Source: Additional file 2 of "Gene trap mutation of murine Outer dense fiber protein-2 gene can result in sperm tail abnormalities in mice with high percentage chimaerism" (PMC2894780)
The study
Odf2 is a major protein of the outer dense fibers, which run alongside the microtubule doublets of the sperm tail. The authors made chimaeric mice by injecting XL169 embryonic stem cells, in which a β-geo gene-trap cassette interrupts one of the two Odf2 alleles, into C57BL/6 blastocysts. They examined breeding, sperm and testis in males of different degrees of chimaerism.

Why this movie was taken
It records live sperm from the cauda epididymis of high percentage XL169 chimaeric males (over 90% by coat colour), using computer assisted sperm analysis equipment and software. It is a single grey-scale light microscopy view; no fluorescent marker is described, so brightness does not report a specific molecule. No control sperm are mentioned in the caption. The frames carry no clock or scale bar, and frame interval and magnification are not given for the movie. Many frames in the file are repeats (about 363 distinct of 1928).

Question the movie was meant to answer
What do sperm from these males look like, and how, if at all, do they move?

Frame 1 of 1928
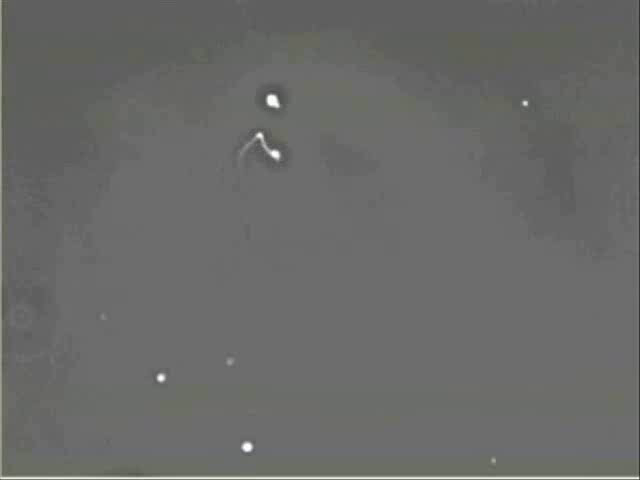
The cells here are mouse sperm from the cauda epididymis, where sperm are stored after acquiring the capacity to swim. Each normally has a hooked head carrying the nucleus, a mitochondria-wrapped midpiece and a long, thinner principal piece. Dynein motors slide the axoneme's microtubule doublets to bend the tail, while outer dense fibers, rich in ODF2, run beside the doublets, stiffening the tail and helping it transmit force and resist damage. The movie asks whether sperm from males built largely from XL169 cells keep an intact tail and a propulsive beat. A given sperm may carry either Odf2 allele or come from the host embryo, and its genotype cannot be seen here.

One sperm is clearly recognisable: a bright terminal body, probably its head, continues into a thick segment, probably the midpiece, which turns sharply at a bright point before a thinner tail fades away. The bend may lie at the midpiece–principal piece junction, with a retained cytoplasmic droplet possible at its apex. It could be a structural kink or one phase of a strong beat; a single frame cannot decide. The neighbouring compact body shows no clear tail and may be a detached head, a coiled sperm or another cell. The other round specks cannot be identified as sperm. Motility is still untested.

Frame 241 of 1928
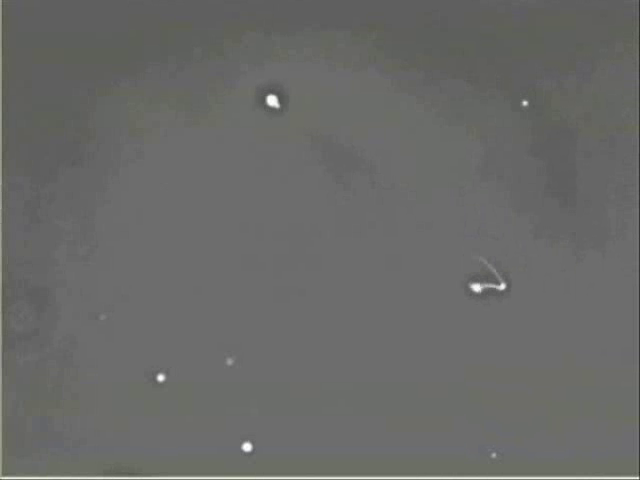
This sperm is motile: it swims along a clockwise arc, while the neighbouring compact body and the specks stay in place, so fluid drift is unlikely to explain the movement. The tail remains sharply bent at the same bright point in every sampled position, making a persistent kink more likely than the passing beat phase I left open earlier.

The midpiece travels almost side-on, with the kink on the outside of the curve, the head on the inside and usually slightly ahead, and the thin tail trailing. The angle between midpiece and tail narrows and widens between roughly 70 and 105 degrees, so dynein-driven bending probably continues beyond the kink and pushes the cell forward. This off-axis thrust probably turns the cell, since the head swings clockwise around the kink as the path curves.

Reduced ODF2 might weaken this region, but a retained droplet or osmotic swelling can also angulate sperm tails, and this cell's genotype is unknown. The neighbour shows no sign of motility.

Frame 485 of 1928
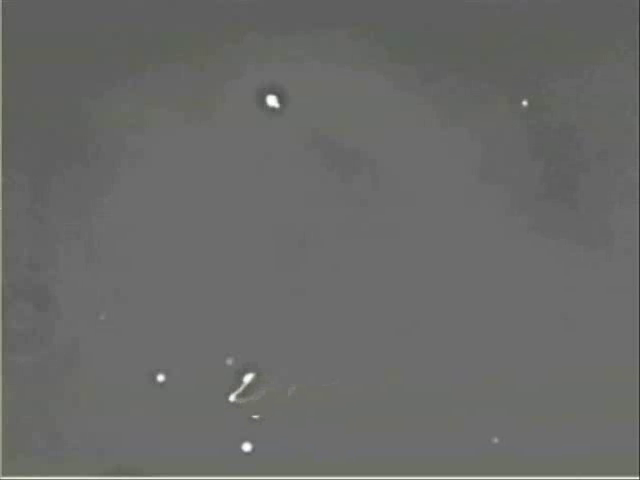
The sperm keeps propelling itself in a wide clockwise curve at a fairly steady pace, turning from descending to moving across and slightly upward past the stationary round specks. One faint speck shifts slightly, but far too little for drift to explain this travel.

The kink persists on the outside of the curve, and head and tail rotate clockwise with the path, so the midpiece keeps nearly the same slant to the direction of travel, with the head a little ahead. Such a turn fits thrust acting through a permanently bent cell: at this scale viscosity dominates, so a lasting asymmetry in shape or beat steers continuously.

The thin tail alternates between straight and curved, strengthening the case for dynein-driven bending beyond the kink, though the sampling cannot resolve its rhythm. In normal mouse sperm, glycolysis along the principal piece supplies much of its ATP, so distal motors could probably keep working despite the bend. The midpiece also flexes slightly, so it may be compliant or active rather than rigid. Whether reduced ODF2 caused the kink remains untested; the compact neighbour stays immotile.

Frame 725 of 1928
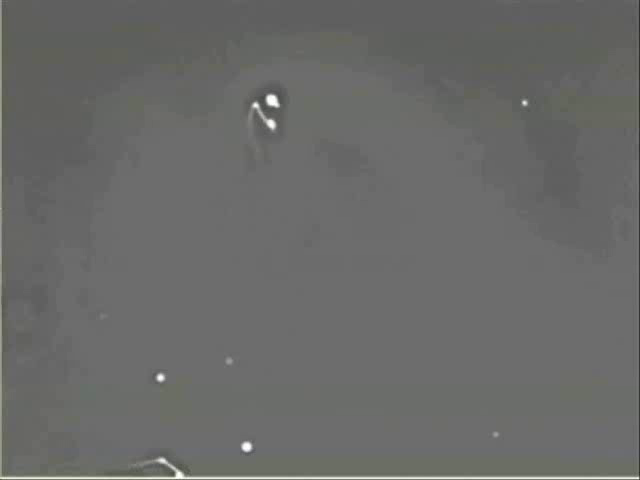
The sperm swims clockwise back up to the compact body it started beside, nearly closing a loop about twelve times as wide as its own head-to-kink length, at a fairly steady pace. The head stays on the inside of the turn and the kink on the outside while the whole cell rotates with its path, so the bent shape probably acts as a fixed rudder. The midpiece–tail angle still opens and narrows, always with the tail on the same side, consistent with a tail that keeps beating. The beat drives the cell, but circling yields little net progress. The compact body does not move as the sperm arrives.

A second sperm has entered from the edge and swims head first with its tail trailing. It too has a bright point behind the midpiece, but there it first lies nearly straight, then bends to one side, briefly to the other, and back again. Such alternating bends fit dynein working in turn on opposite sides of the axoneme through a flexible junction. The shared bright point may be a retained droplet or the midpiece–principal piece junction itself. Weakened outer dense fibers could contribute, but two cells of unknown genotype cannot show that.

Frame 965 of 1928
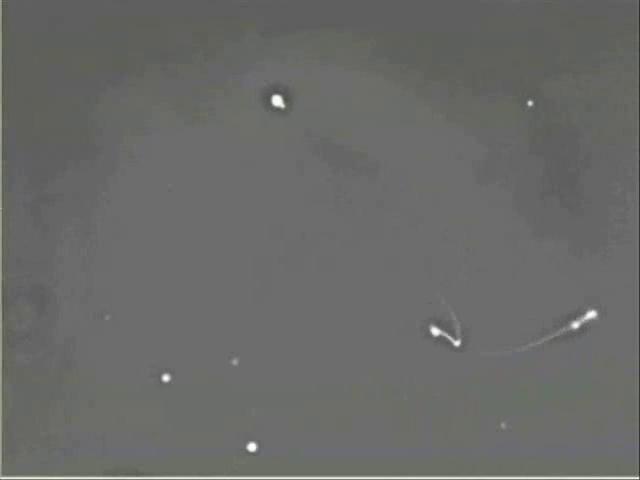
Two propelled sperm now contrast shape with direction. The first passes the immotile compact body and repeats its clockwise arc, turning from crossing to descending. The head stays on the inside of the curve and the kink on the outside. Beyond the kink, the tail angle varies but never straightens or changes side in the sampled views, which strengthens the case for a fixed bend that steers.

The second sperm swims head first along a gently rising path without circling. Its tail bends behind the midpiece to one side, then the other, straightens, bends sharply again with a long curved wave behind it, and ends nearly straight. Continued reversal makes this probably the beat, perhaps acting through a compliant junction, with dynein on opposite sides of the axoneme working alternately. The flexible cell's path is about a quarter longer and its net displacement about half as large again, so the first seems to lose some speed and still more directionality. The persistent bright point could be a retained droplet; a role for ODF2 remains unproven.

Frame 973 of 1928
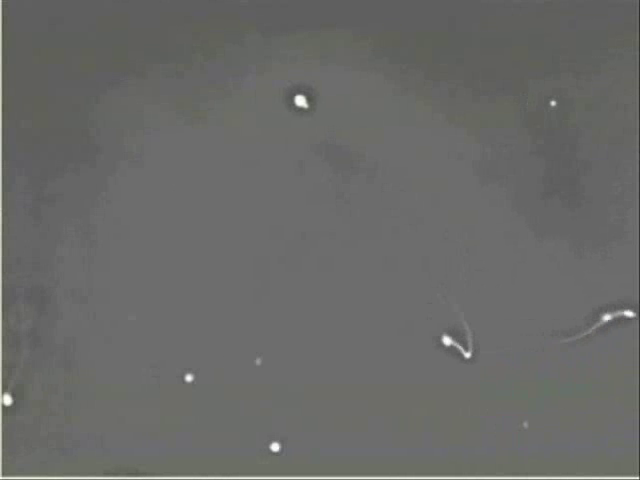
The kinked sperm keeps swimming. All the immotile bodies shift together by the same amount, most simply because the stage was moved, so only displacement relative to them counts as swimming. On that basis this cell moves a short way down and across, continuing its clockwise turn. Its sharp bend persists and its thin tail trails, and the cell again advances almost broadside to its midpiece with the head slightly ahead. The off-axis thrust inferred earlier remains plausible.

The second sperm advances head first by a comparable, slightly shorter distance. Its nearly straight midpiece becomes arched, and the tail behind the bright point takes the opposite curvature, making a shallow S. Dynein activity has therefore probably switched sides along the axoneme, and flexure is not confined to a hinge at the bright point.

A further body with a faint tail, probably a third sperm, appears at the edge; the field shift alone could have revealed it, so its motility is untested.

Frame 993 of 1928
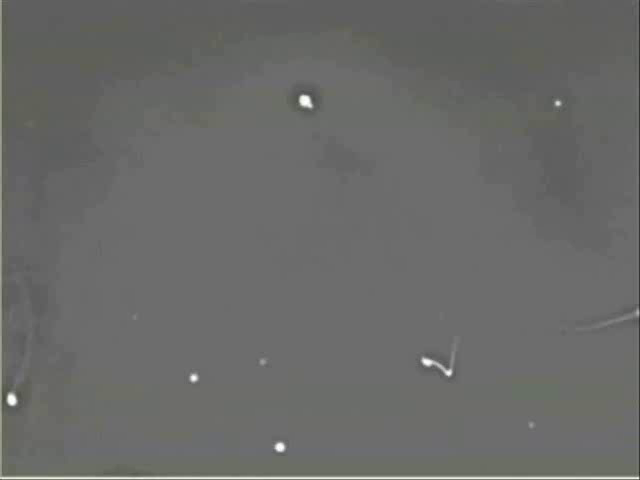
Both active sperm keep beating, and the kinked cell shows most clearly how a working tail moves a misshapen body. Relative to the stationary bodies, it advances at a roughly even pace, down and then increasingly across, continuing its clockwise arc. The visible tail swings from leaning over the head to leaning away, modestly opening the kink without straightening it, while the midpiece rocks one way and partly back. That rocking is probably the body's recoil from dynein-driven bending beyond the kink. The head stays slightly ahead of the kink throughout, so the lasting feature is the misaligned shape, held at a slant to the path.

The flexible sperm swims out of the field. Its tail swings from one side of the bright point to the other, supporting a reversible beat.

The cell newly visible at the opposite edge has a long, curved tail, confirming it is probably a sperm, but it shows no clear beat or progress beyond the shared field shift.

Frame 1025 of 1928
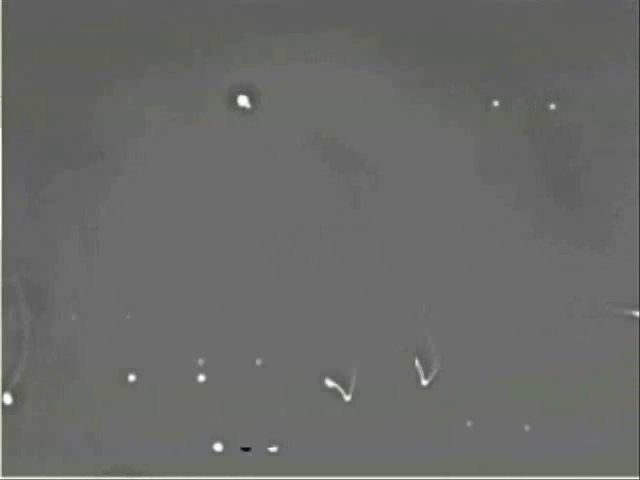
The kinked sperm is still propelling itself, and no second kinked sperm has joined it. Only the farther-along V is the live cell: the other V repeats its earlier position exactly, and specks are doubled too, so these are retained images from before another shift of the field.

Measured against the compact body, the live cell moves diagonally down and across, with no clear further clockwise turn over this short stretch. Its midpiece swings steeper as the tail closes toward it, then swings partly back as the angle reopens. This coupled rocking fits dynein bending the tail while head and midpiece recoil, adding a side-to-side wobble to the longer arc. The angle flexes but never straightens, so the site is compliant yet persistently bent.

A short bright segment with a faint trailing tail, seen at the edge where the flexible sperm left, is probably that cell brought back into view, still ahead. The sperm at the opposite edge is probably a retained image, so its stillness says nothing about motility.

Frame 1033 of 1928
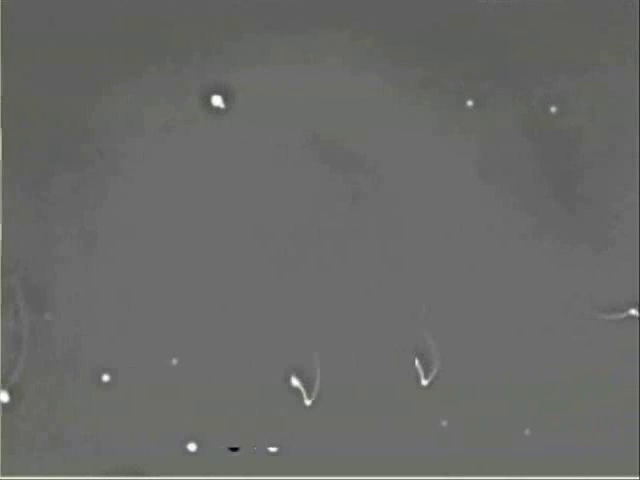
The kinked sperm is still driving itself, and its path has turned more nearly across. Relative to the compact body, which moves only with another field shift, the kink advances across and slightly down while the head travels a shorter distance. The midpiece therefore swings clockwise and steepens. Beyond the kink, the visible tail bows toward the head, slightly narrowing the angle. This again pairs tail closing with midpiece rotation, as expected if dynein bends the tail while the head and midpiece recoil. One new position cannot separate this rocking from steering, but the flatter path fits the resumed clockwise arc.

The cell at the edge now shows a bright point with a long, curved trailing tail, strengthening its identification as the flexible sperm. It has barely moved in view despite the field shift, so it is probably still swimming away. Its previously straighter visible tail has become an arc, consistent with a continuing beat. The unchanged second V remains a retained image.

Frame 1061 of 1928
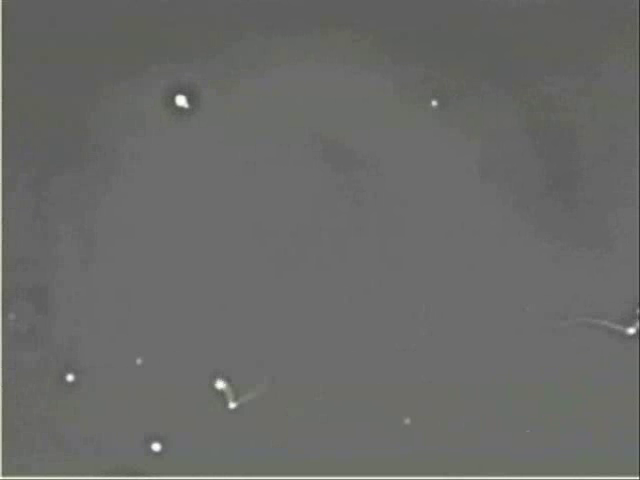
The kinked sperm keeps driving itself and now moves almost straight across relative to the compact body, with the head ahead and the tail trailing obliquely. This continues the flattening of its clockwise arc. Its tail swings from nearly upright to slanting away, opening the angle from a narrow V to roughly a right angle without straightening it. The midpiece first tilts shallower, as expected from recoil, then steepens back to about its starting tilt and arches while the tail opens further. The midpiece therefore probably bends too, through its own dynein activity or passive compliance, so the simple pairing of tail closing with midpiece steepening was too strict.

The flexible sperm also moves away from the compact body. Its visible tail reverses curvature and a short segment turns sharply beyond the bright point, supporting alternating bends.

The second V and opposite-edge sperm stay fixed during the field shift, then vanish, confirming them as retained images.

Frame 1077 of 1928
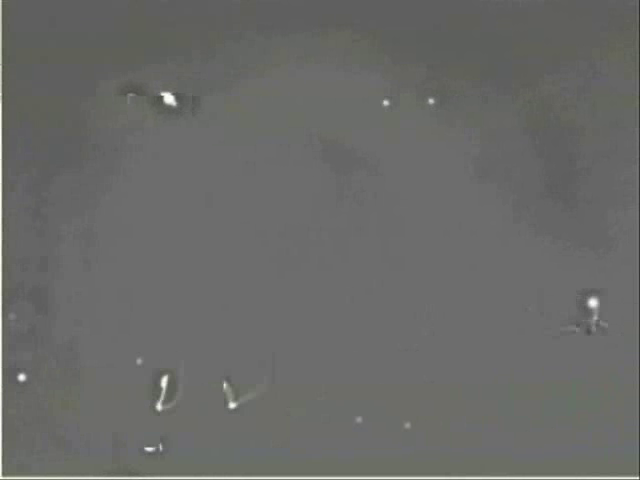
The kinked sperm makes one large bend and recoil cycle. Measured against the immotile bodies, which share another field shift, its kink sweeps well ahead across the path while the head advances only slightly. The midpiece therefore swings clockwise from leaning forward to leaning slightly back, and the thin tail closes from roughly a right angle into a narrow, bowed U beside it. Dynein-driven bending of the tail probably powers this, with the head and midpiece rotating in recoil. The kink, usually just behind, now edges ahead of the head, so the two can change places in front as the cell rocks. The intermediate views add no new cell position, so the speed of the swing is unresolved. The second, partly erased V is a retained image.

The flexible sperm's probable head is back in view, joined by a short segment standing nearly at right angles to its remaining visible tail. The sharp turn seen earlier was therefore probably its midpiece bending strongly at the junction. Image remnants obscure the tail, so this view cannot show whether that bend is still reversible.

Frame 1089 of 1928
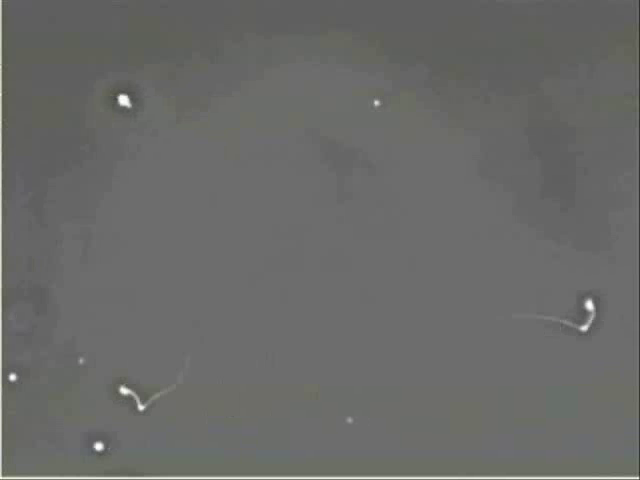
The kinked sperm completes the opposite half of its rocking cycle. Allowing for a small field shift, its head swings well ahead and slightly down while the kink advances much less, so the midpiece rotates counterclockwise from leaning slightly back to leaning forward. The tail reopens from a narrow U to slightly beyond a right angle. This supports head and kink alternating in front, probably as dynein-driven tail bending makes the front recoil. The midpiece is clearly arched, so it bends as well as rotates. Net travel remains mostly across, and the single new position leaves the swing's speed unresolved.

The flexible sperm is now clear of image remnants: its curved midpiece meets the trailing tail at about a right angle at the bright point, while its head has advanced only slightly. The two cells therefore look alike here. What separates them is range: the flexible cell straightened earlier, whereas the kinked cell has not. Both probably have a compliant junction or retained droplet there; neither identifies an ODF2 defect.

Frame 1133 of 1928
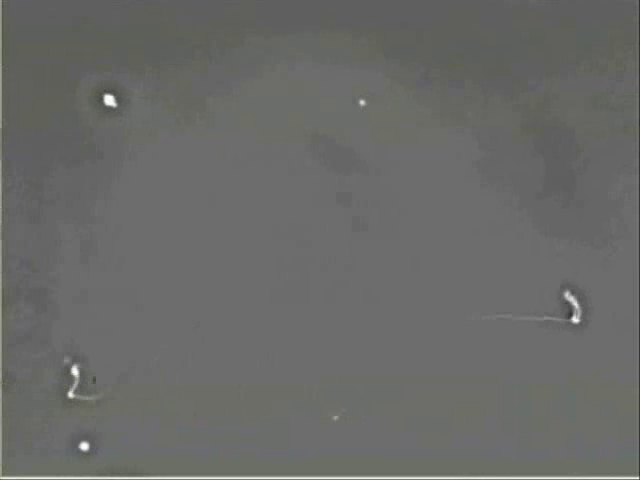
The kinked sperm keeps rocking as its path turns upward, the next part of its clockwise arc. Relative to the compact body, the kink first advances while the head recoils and the midpiece swings upright; the tail then closes into a narrow V. As the tail reopens to about a right angle, the head swings forward again. Finally the kink overtakes the head, and midpiece and tail rotate clockwise together with little change in angle. That last step looks like steering of the whole bent body, whereas the earlier alternation fits recoil from dynein-driven tail bending.

The other sperm progresses much less, edging upward nearly broadside to its tail. Its midpiece arches until the head leans back over the tail, which flattens from an arc, so it still flexes. However, its sharp bend stays on the same side throughout. This weakens my earlier contrast between the two cells: a flexible junction may be becoming lastingly angulated, with propulsion lost, or the bend may be a prolonged beat phase. Neither possibility identifies an ODF2 defect.

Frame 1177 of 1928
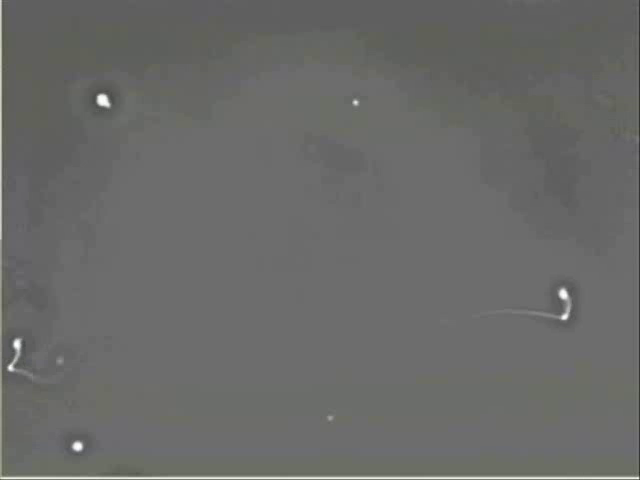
The kinked sperm goes through another rocking cycle and swims past a faint, stationary speck that lay just ahead of its head, a close landmark confirming that it is propelled. At first the kink advances mostly across while the head lags, so the midpiece tilts clockwise and the tail closes into a narrow, upward-curved U. The head then catches up and the midpiece swings back. The tail straightens, then reopens to roughly a right angle or slightly more, with its curve now farther from the kink. That fits dynein-driven bending moving down the tail, though the sampling cannot track a wave. Most of the tilt is reversed, so it was chiefly recoil, while the path turns more steeply upward at the end, continuing the clockwise arc.

The other sperm hardly advances. Its arched midpiece swings upright and its tail bows slightly, but the sharp bend stays on the same side. A lasting bend with weak propulsion now looks likelier than a prolonged beat phase; its cause remains unknown.

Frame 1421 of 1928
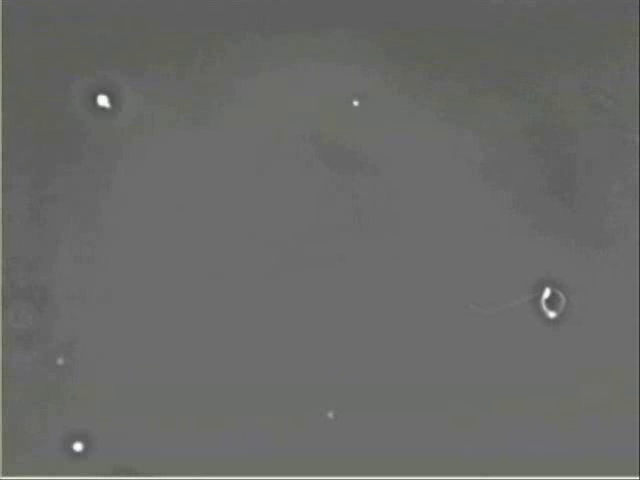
The slower sperm has folded its front end onto its own tail and now holds a nearly closed loop. First its midpiece swings down about the bright point until head and midpiece overlie the tail. The loop then opens on the opposite side: the midpiece curves down from the head to the bright point, and the thin tail arcs back to cross near the head and trail away. The bend therefore passes through a hairpin and switches side in projection, either by folding over itself or as the cell rolls; this revises my view of a bend fixed to one side.

After this quick change the loop only rounds slightly and turns a little more upright, while the cell hardly progresses. Sustained dynein sliding on one side, osmotic swelling or a weakly supported tail could hold it coiled; none can be singled out here. Head–tail adhesion is also possible.

The kinked sperm swims out of the field early, leaving briefly only its tail visible while the specks stay put, so it was still propelled when last seen.

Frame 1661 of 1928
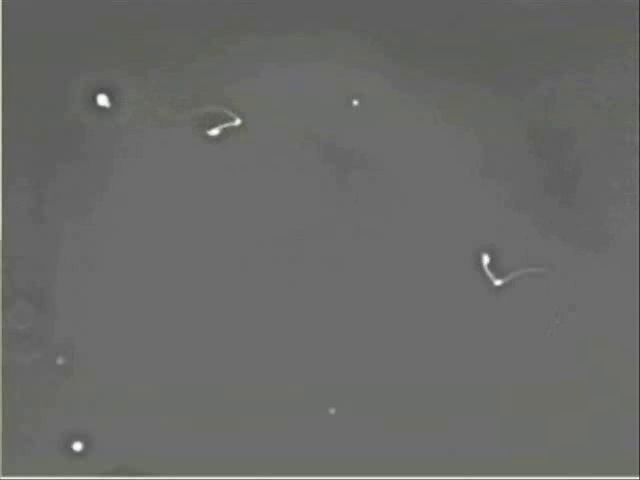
The looped sperm uncoils twice and regains propulsion, so the coil was reversible; lasting head–tail adhesion or a fixed osmotic coil is now less likely. It first holds its loop nearly in place. The loop then springs open, the tail standing out beside the midpiece, but the tail at once closes into a second loop on the opposite side, mirroring the first. When this opens too, the cell moves off head first on a course more than 100 degrees from the one it held before stalling, and ends bent the other way at an obtuse angle. Dynein-driven bends probably alternate again, although rolling could also mirror the shape. This corrects my view that a lasting bend was replacing its beat: the junction is strongly compliant, propulsion is intermittent, and the stall has served to turn the cell.

A kinked sperm re-enters from the edge, probably the earlier cell completing its circle beyond view, since the gap fits that cell's speed and curvature. It arches past the stationary compact body and turns downward, while its midpiece rotates clockwise through a little over a quarter turn. Its tail angle opens and closes repeatedly, from about 70 to 125 degrees, without straightening or changing side, again fitting an active tail steering through a persistent bend. Neither cell's genotype is known.

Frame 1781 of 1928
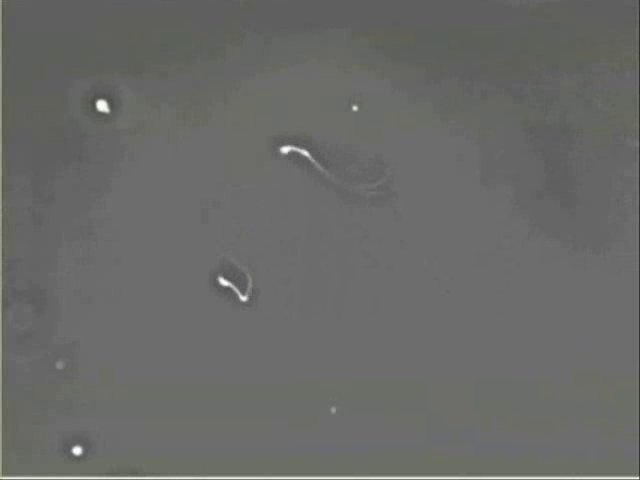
The slower sperm has fully regained propulsion, now swimming head first about a third farther than the kinked cell, and roughly back toward the side it came from. Its bend at the bright point reverses more than once, the tail lines up with the midpiece between bends, and finally midpiece and tail form one smooth S-shaped curve. That curve probably reflects dynein-driven bends of opposite sign along the axoneme, so the cell transmits a working beat across the region where it had earlier folded. This strengthens the view that its coil was temporary; what stalled and restarted it is unknown.

The kinked sperm swims down and away from the compact body, its course turning clockwise by about 50 degrees. Its head and midpiece rock before rotating clockwise overall, by roughly 65 degrees, while the tail first straightens along its length, then bows back toward the head. The angle at the kink opens briefly just past a right angle, then closes and stays acute, so an active tail again steers through a lasting bend. Both cells are motile, but only one recovers a straight junction. Neither genotype is known, so ODF2's role remains untested.

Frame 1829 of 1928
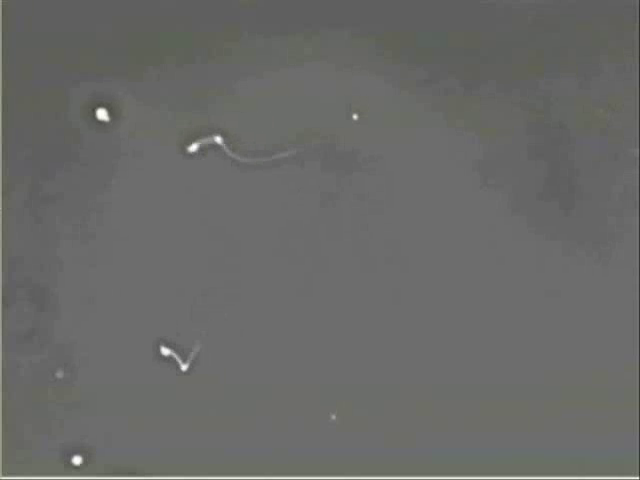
The flexible sperm makes nearly a full side-to-side swing of its beat and swims steadily across, head first, toward the compact immotile body, which still lies a few midpiece lengths ahead at the end. Its midpiece, first aligned with the tail, tips upright at the bright point and holds there. It then swings rapidly back through level until the head dips, leaving midpiece and tail as oppositely curved arcs of a shallow S. This reversal fits alternating dynein activity acting through a compliant junction. The tail nearly vanishes during the swing and then returns, so it probably left the focal plane, and rolling may contribute.

The kinked sperm travels almost as far, relative to the immotile bodies, as its path turns from steeply downward to mostly across. Its tail, at first bowed back over the midpiece, opens from about 45 degrees to nearly a right angle without straightening. The midpiece only rocks and ends near its original tilt, but over so short a stretch rocking of this size can hide the slow rotation that keeps the body turning with its path, so this does not count against steering by shape; changing tail thrust may contribute.

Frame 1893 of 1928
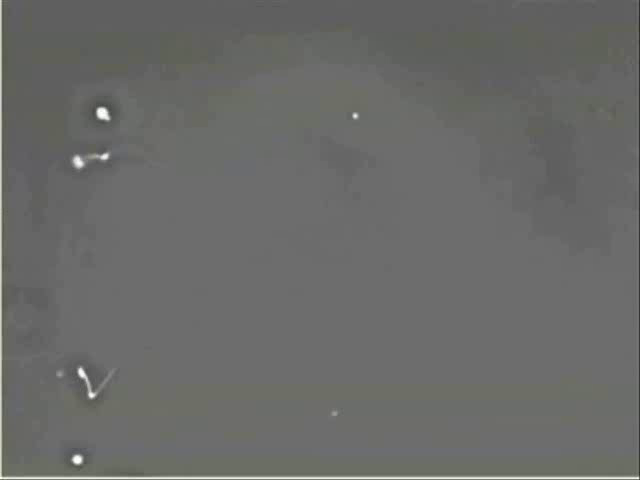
The flexible sperm keeps a propulsive, reversing beat and passes beneath the compact body, which stays still. Its tail changes sides at the bright point, making the cell briefly one smooth arc with its midpiece, then nearly straight. The midpiece shortens in view and recovers, the tail nearly vanishes and the head ends looking broader. Together these favour rolling or out-of-plane beating, since the flattened mouse head changes apparent width as it turns.

The kinked sperm travels about three-quarters as far. Its tail closes into a narrow U as the midpiece steepens clockwise, then straightens and reopens to roughly 65–70 degrees while the midpiece swings only partly back. Rocking thus leaves a net clockwise rotation of about 25 degrees as the path flattens, close to the turn of the path itself, so unequal bend and recoil strokes may be how the body keeps turning with its course. Its kink still never straightens. Both tails generate thrust, but neither cell's genotype is known.

